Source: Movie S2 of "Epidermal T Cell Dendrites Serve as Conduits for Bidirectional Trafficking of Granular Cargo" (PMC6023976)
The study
The authors label intracellular granules in dendritic epidermal T cells (DETCs) in the ear skin of living, anaesthetised mice and film them by confocal microscopy. DETCs have a cell body in the basal epidermis and long projections (dendrites), many reaching toward the skin surface.

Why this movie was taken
It is part of the description of LysoTracker-stained granules in unwounded skin. A healthy IL2p8-GFP mouse was imaged 1 h after intradermal LysoTracker Red. GFP (blue) marks DETCs only, among epidermal cells; LysoTracker (yellow) stains lysosomes, in other cells too. Left and middle columns: four optical sections with raw LysoTracker (Z = 2.4, 6.0, 7.2, 10.2 µm; larger Z is probably deeper). Top right: maximum projection, LysoTracker kept only inside the GFP mask. Bottom right: masked LysoTracker alone, in a "fire" intensity palette. Scale bar 10 µm. Clock in min:sec; the paper gives 10–30 s between stacks. The last usable frame reads 00:20, so playback may repeat (unsure).

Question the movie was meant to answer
Where are the LysoTracker-stained granules in the DETC, and do their position, number or brightness, or the cell's shape, change over time?

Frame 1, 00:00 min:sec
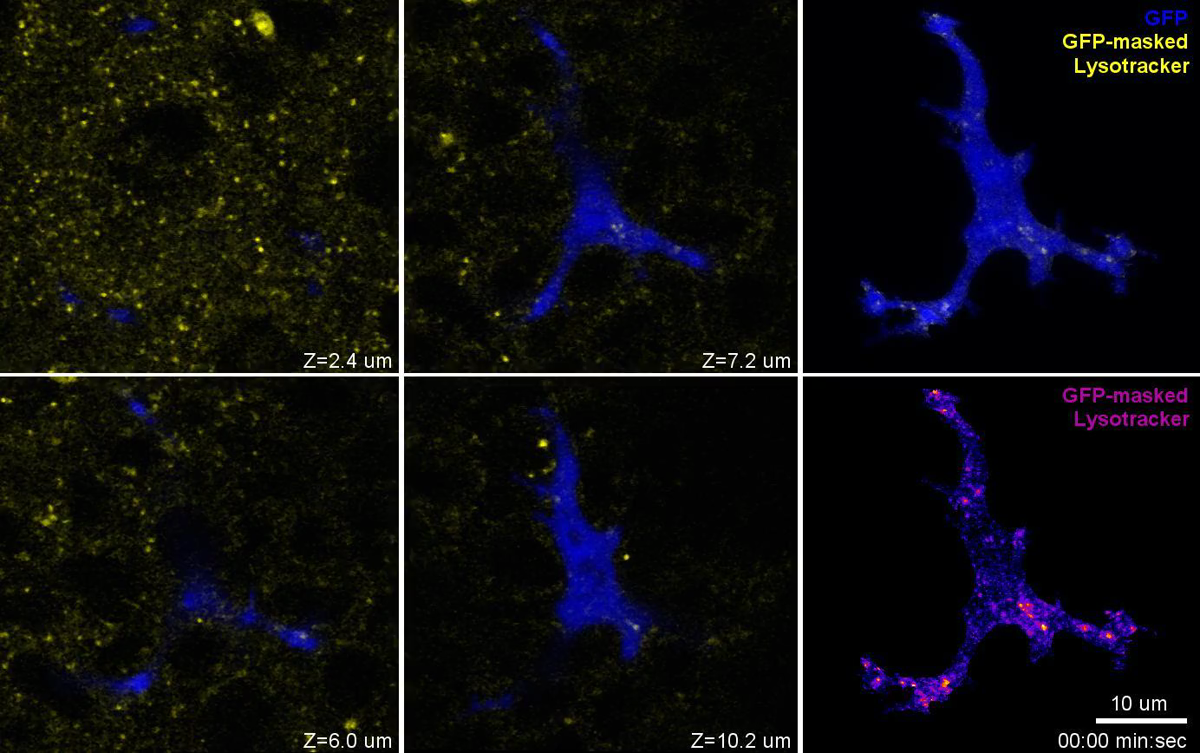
A dendritic epidermal T cell sits among keratinocytes in unwounded ear skin, its body deep in the epidermis and its dendrites reaching up between its neighbours. Other work shows that DETCs are resident γδ T cells that sense keratinocyte stress and can release growth factors and cytotoxic molecules; in resting skin, their apical dendrite tips stay anchored near keratinocyte junctions, with T cell receptor signalling there. LysoTracker accumulates in acidic compartments, so it reports lysosomes and probably secretory lysosomes, but not their cargo or release.

This cell has the branched shape of an unactivated DETC. Its thick body fills the 10.2 µm section, its arms spread at 6.0–7.2 µm, and only separate tips remain at 2.4 µm, which fits larger Z being deeper. Its brightest acidic granules cluster in the dendrites, near their ends and at the base of one branch, while much of the body holds only faint specks, some perhaps noise. The nucleus probably takes up much of that body, and weaker signal at depth could exaggerate the contrast. Keratinocytes carry many LysoTracker puncta too, so the GFP mask is needed, though it may admit some signal from touching neighbours.

The next stacks will test whether these granules hold their positions or travel, and whether the dendrites remodel.

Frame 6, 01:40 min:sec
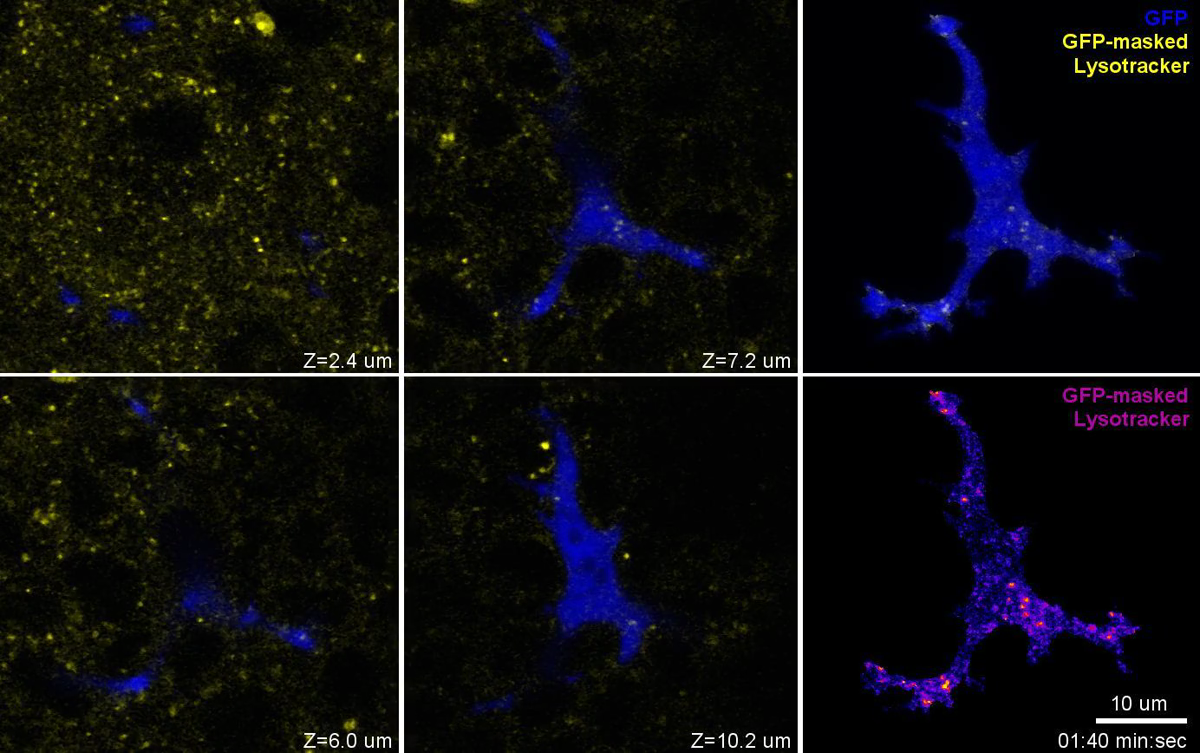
Over these 100 s the DETC moves one acidic granule into its body while most of the others shift only locally. At the branch base a compact cluster loosens into a string, and from about 01:00 its leading spot travels roughly 2 µm into the body in steps of less than a micrometre per stack. Such a short, stepwise path fits a brief microtubule run, though 20 s sampling and the lack of a microtubule marker leave this a guess. The long dendrite's tip and the other arms keep LysoTracker spots near their ends, perhaps tethered to cortical actin. Whole-cell LysoTracker signal shows no loss, so individual fading spots are not evidence of release.

The main arms stay in place, but the periphery is already remodelling. The arm beyond the branch base loses much of its GFP signal at 2.4 µm between 00:20 and 01:40, while the other apical tips keep theirs, so this apical contact is probably being withdrawn. The lower arm puts out a blunt process about 1.4 µm long beside the gap below the body, and a side knob on the body sharpens. The spur on the long dendrite keeps its length. Actin probably drives this probing. Nothing suggests rounding or activation.

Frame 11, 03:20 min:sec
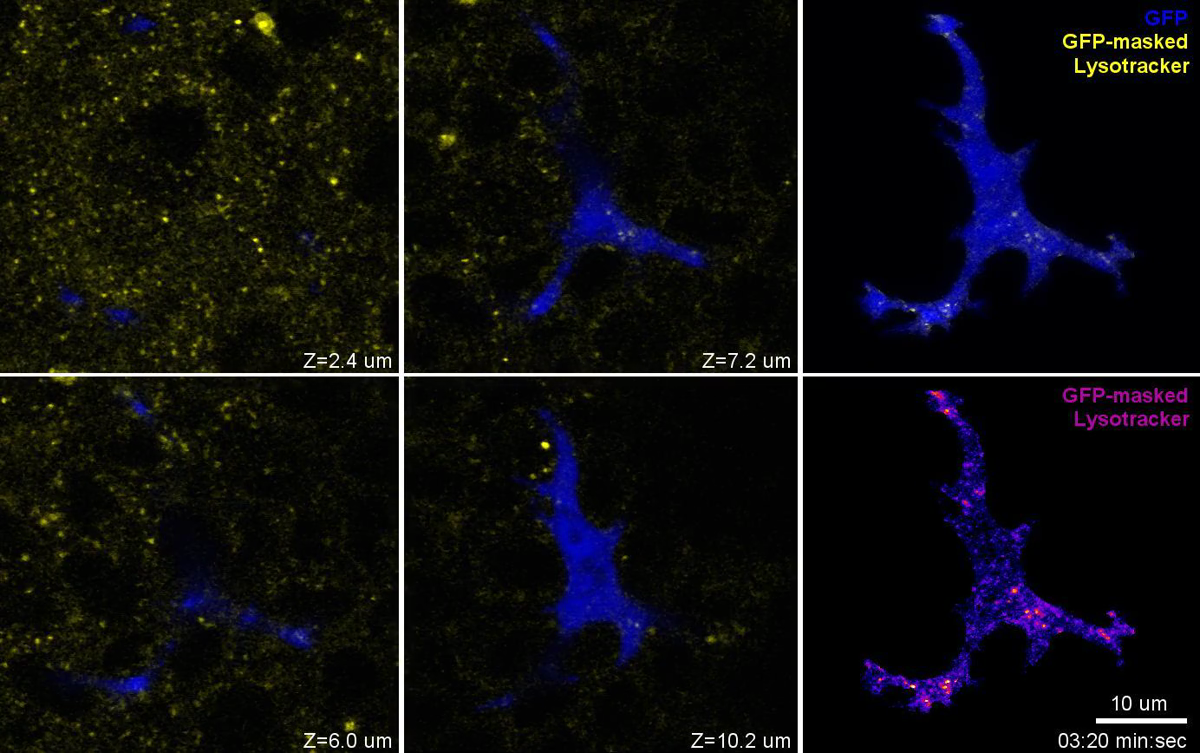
The DETC withdraws one apical contact while keeping its resting form: the arm beyond the branch base loses nearly all its GFP at 2.4 µm by about 03:00, and the thin filament beyond its tip shortens. The tips of the other two arms keep their size at that level, so a shift in focus is unlikely and local retraction fits better. The body and the shafts of all three arms stay in place.

The granule that moved into the body does not return to its cluster. It stays about 2 µm from where it started and moves less than a micrometre around its new position, as if held there, while the spots left at the branch base gather and spread between stacks. A short delivery followed by retention therefore fits better than aimless jostling, though faster runs could be missed at 20 s sampling. LysoTracker spots also persist at the long dendrite's tip, near the spur along that dendrite and in the lower arm, which suggests local tethering there too.

The lower arm's blunt process reaches about 2.3 µm at 02:00 and then pulls back by more than half, while the stubby side branch tapers, consistent with trial extensions driven by actin. Nothing here shows granule release or a response to stress.

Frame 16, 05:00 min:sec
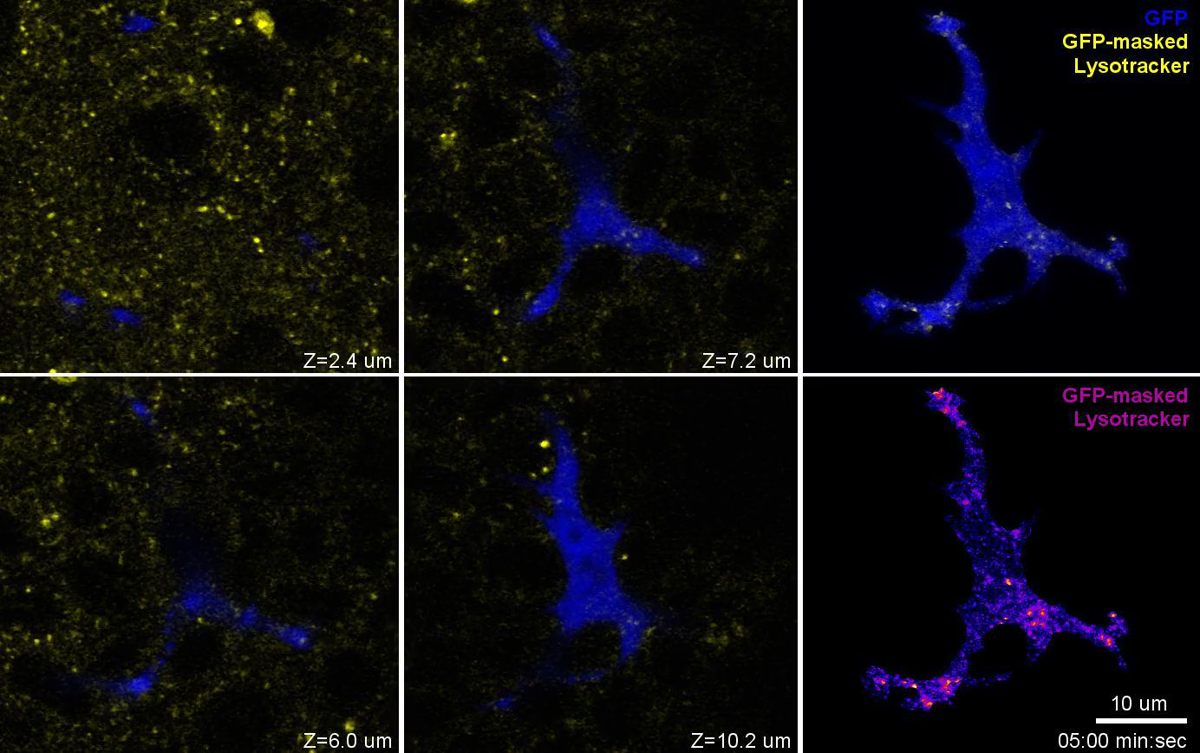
The DETC reaches around a neighbouring cell: a thin process from its lower arm grows towards the tapered stubby branch and nearly encloses a rounded gap that probably holds a keratinocyte. The process lengthens by about 3 µm between 04:00 and 05:00, most of it in 40 s, starting from the same site as the earlier, abortive outgrowth. A faint link to the stubby branch appears at 04:40 and strengthens by 05:00, though I cannot tell whether the two tips touch. The speed fits actin-driven, filopodium-like growth, and the second attempt at one site suggests a local hot spot for protrusion. The body's side knob also puts out a fine spike and the long dendrite's spur briefly lengthens by about a micrometre, so the cell is probably sampling neighbours at several sites while its main shafts stay put.

The brightest acidic granules do not follow this growth: they remain at the dendrite ends, the branch base and the isolated body site, shifting about a micrometre. Weak LysoTracker puncta do lie along the new process from 04:20, so small granules may enter it. The large granules and the fine protrusions still look largely independent on this timescale.

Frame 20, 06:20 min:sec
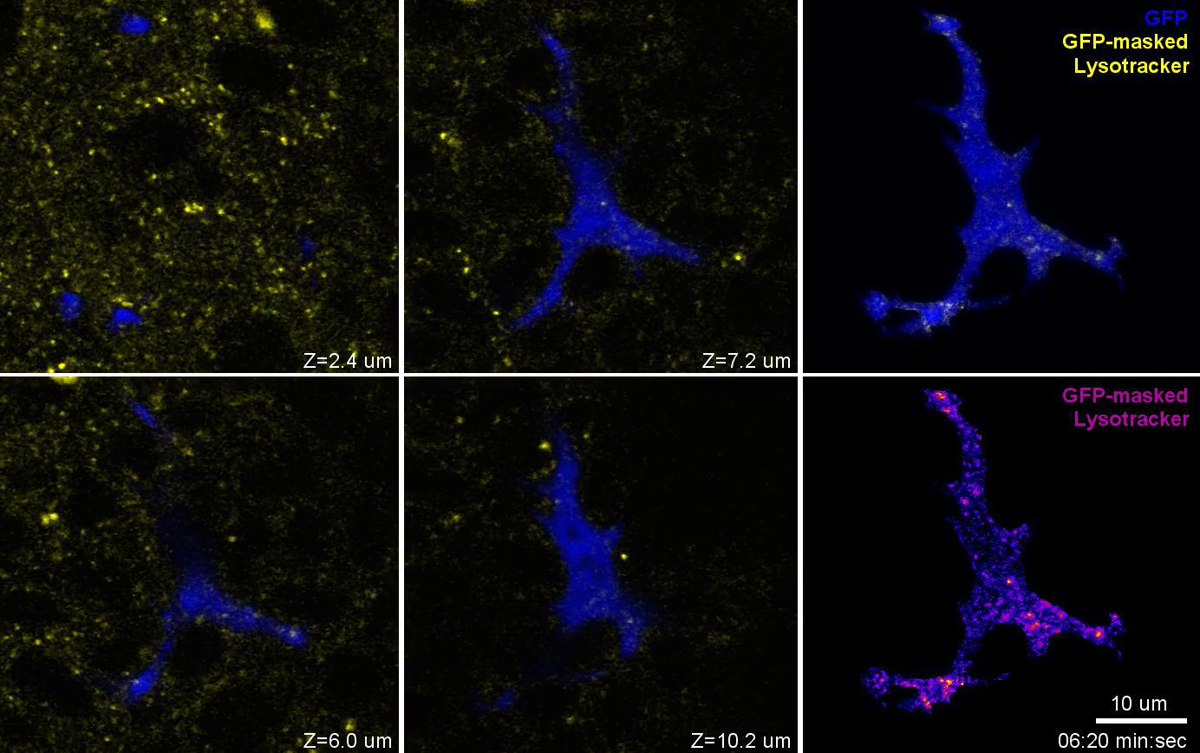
The DETC loses its near-enclosure of the neighbouring cell: the faint link between the lower arm's process and the stubby branch is clear until about 05:40 and gone by 06:00, leaving a blunt branch end and a process that keeps nearly its full length of about 4 µm. The link therefore broke on the stubby branch's side while the lower arm's process stood firm. A contact of about a minute fits transient, actin-driven probing that ended when the branch's thin tip let go or retracted, though thinning below detection would look the same.

In the last stack, the tips at 2.4 µm look larger and more of the body enters the 7.2 µm section while less fills 10.2 µm; all levels change together, so the tissue shifted in depth and the dendrites did not grow.

The bright acidic granules again stay with the stable parts of the cell. LysoTracker spots persist at the branch base, the isolated body site and the dendrite ends, with only local rearrangement. The thin process holds a row of weak puncta reaching nearly to its tip, so it is not empty of acidic compartments, but no bright granule is seen moving into it.

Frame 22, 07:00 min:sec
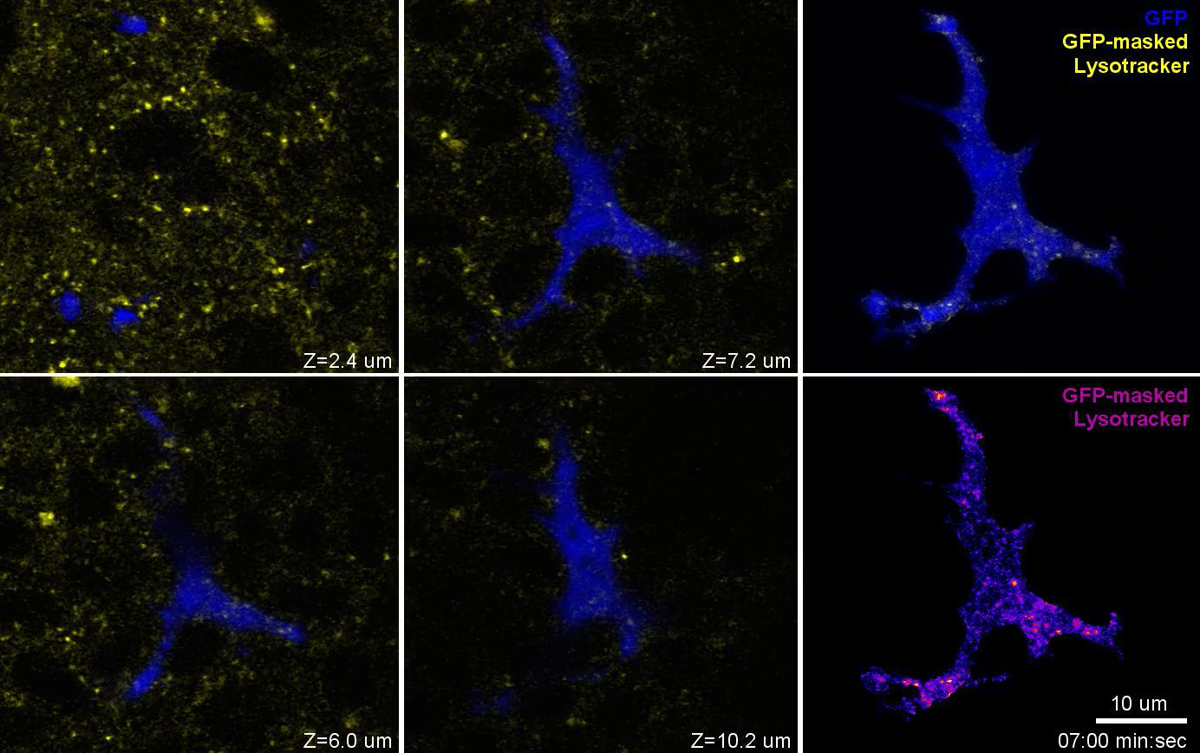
The DETC sends out another probe while its main shafts stay put: the spur along the long dendrite lengthens into a thin filament, visible in the 10.2 µm section. It gains roughly 2 µm over 40 s, a pace that fits actin-driven, filopodium-like growth between keratinocytes; the depth shift that began at 06:20 continues and may exaggerate the gain. Meanwhile, the lower arm's process persists at close to 4 µm without rejoining the stubby branch, so the cell appears to probe sites independently.

The bright acidic granules do not follow. Only faint masked LysoTracker signal lies along the new filament, possibly background, although a bright spot has often sat near the spur's base. In the arm beyond the branch base, the dominant spot near the end gives way to several weaker ones strung along it. Short-range shuffling or granules changing depth could explain this, so it is not evidence of release. At the long dendrite's bend, a bright spot appears at 06:40 in the 6.0 µm section, where there was none before; it lies at the edge of the GFP and could be a granule arriving or a touching keratinocyte's lysosome. Spots at the long dendrite's tip, the isolated body site and the lower arm persist, which still favours local retention.

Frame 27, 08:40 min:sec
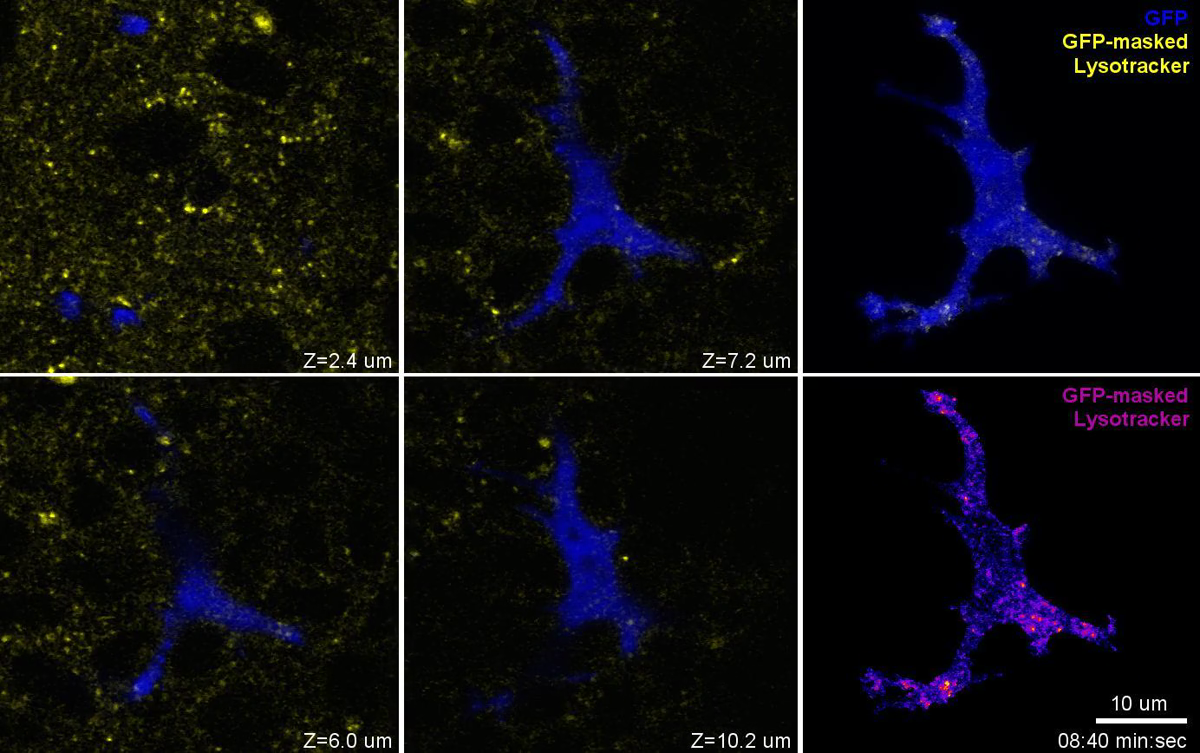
The DETC extends its probing along one flank: the filament at the long dendrite's spur lengthens by another 2.6 µm or so over 100 s, and a short protrusion at the shoulder of the body, present as a stub since the start, begins to lengthen from about 08:20. Both lie in the 10.2 µm section, so the cell is probably feeling between deep keratinocytes with actin-driven, filopodium-like processes. The first filament grows more slowly after 07:20 but has outlasted the earlier arc's contact. The lower arm's process nears the stubby branch again around 07:20–07:40, then draws back. The main shafts hold their places, but the arm beyond the branch base shows almost no signal at 2.4 µm even while the tissue shift enlarges the other two tips there, which confirms that its apical end has retracted.

Most acidic granules stay behind. In the same arm, a dominant spot near the end returns by 07:40 and then weakens again, so its earlier fading was reversible, which argues further against release. A LysoTracker spot reaches the filament's tip at 08:00, which may be a small granule entering it. The bright spot at the long dendrite's bend remains, but at the GFP edge it could belong to a keratinocyte. The isolated body granule drifts about a micrometre towards the body's edge. Spots at the long dendrite's tip, branch base and lower arm persist.

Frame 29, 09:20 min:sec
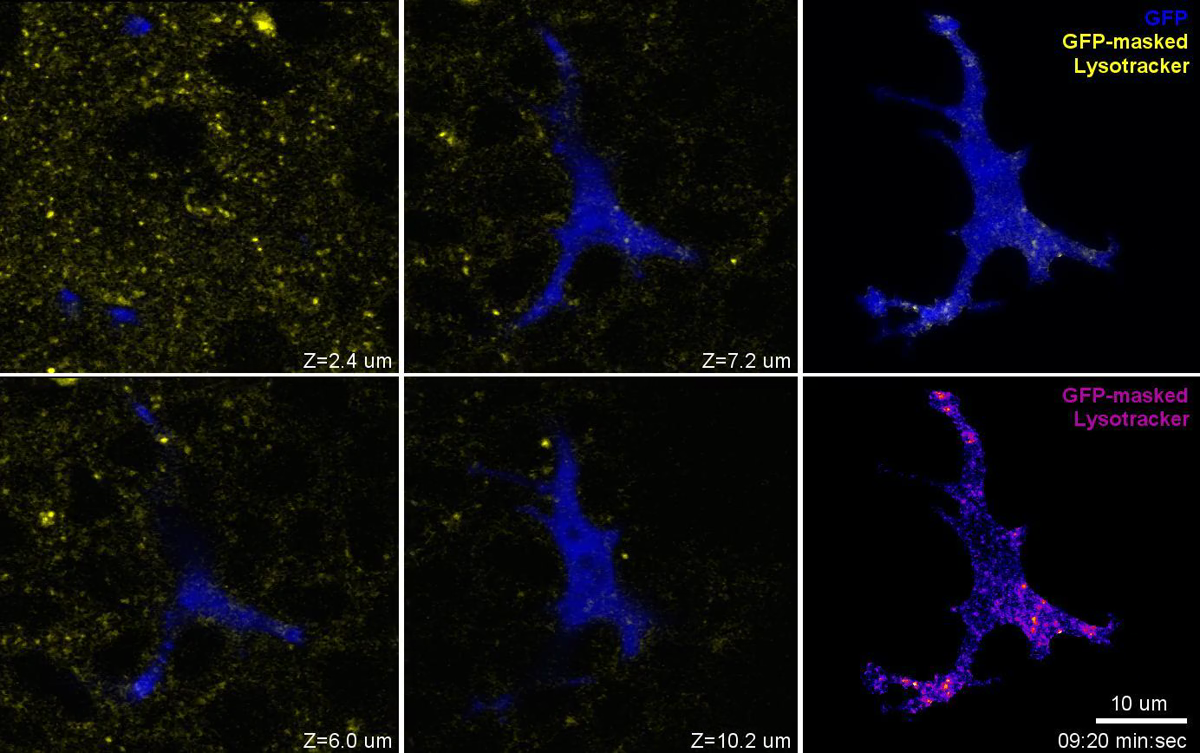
The DETC keeps probing along its flank, but its growth is slowing: the spur's filament gains barely a micrometre in 40 s, and the shoulder spike lengthens slightly, while the body and main shafts stay put. Having persisted for more than two minutes, the filament may be stabilised by adhesion to neighbouring keratinocytes, though no adhesion marker is present. The lower arm's process towards the stubby branch shortens by about half a micrometre, so one probe withdraws as another is kept.

The lower arm's end keeps its earlier form, with a narrow bridge to a terminal knob and a separate thin process beneath. The apical tips at 2.4 µm look smaller again as the tissue returns towards its original depth, so their change is not retraction. The arm beyond the branch base now shows no signal there.

The acidic granules remain mainly in the established arms. In the lower arm, one dominant cluster gives way to several spots, including one on the bridge. Spots persist at the branch base, the isolated site at the body's edge and the long dendrite's tip. The spot at that dendrite's bend stays bright; it still borders the GFP edge, so a keratinocyte lysosome remains possible. None of this indicates granule release.

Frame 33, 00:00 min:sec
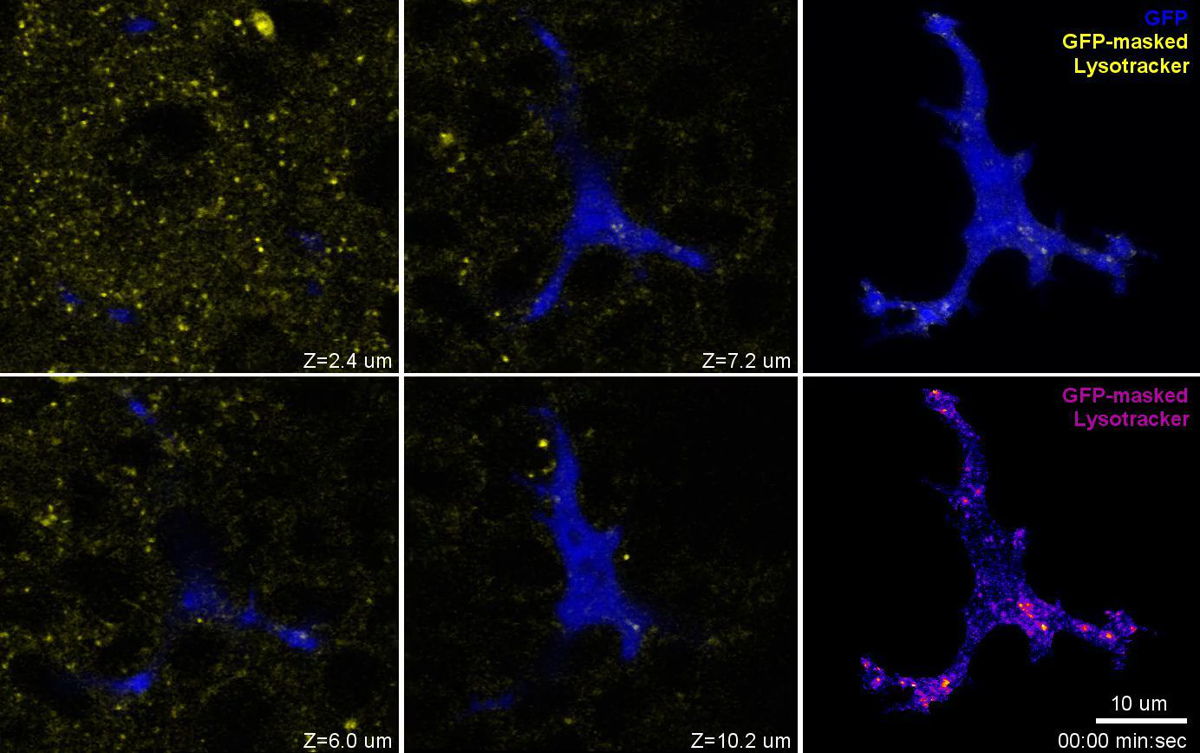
The DETC changes little over its last minute: the spur's filament and shoulder spike persist without clear further growth, and LysoTracker spots still flicker within the established arms and at the long dendrite's tip. The clock then returns to 00:00, so playback has restarted; the cell did not suddenly revert.

The restart allows a comparison across about ten minutes. The body and all three arms remain, while the spur's filament has gained about 5 µm and outlasted the depth shift during which it grew. The arm beyond the branch base has shortened by roughly 2–3 µm, lost its lobed end and lost all its signal at 2.4 µm. The other two arms keep their apical tips, so a uniform depth shift cannot explain this, and local retraction is the best reading.

Granules end in broadly the same regions. The granule that left the branch-base cluster now sits near the body's edge, about 2 µm from where it started. The brightest branch-base spots are dimmer than at 00:00, but most of that fall came in the first two minutes as the cluster spread out, and the signal around them has not fallen. LysoTracker brightness across the cell has not declined, so neither bleaching nor loss of the granules is indicated.

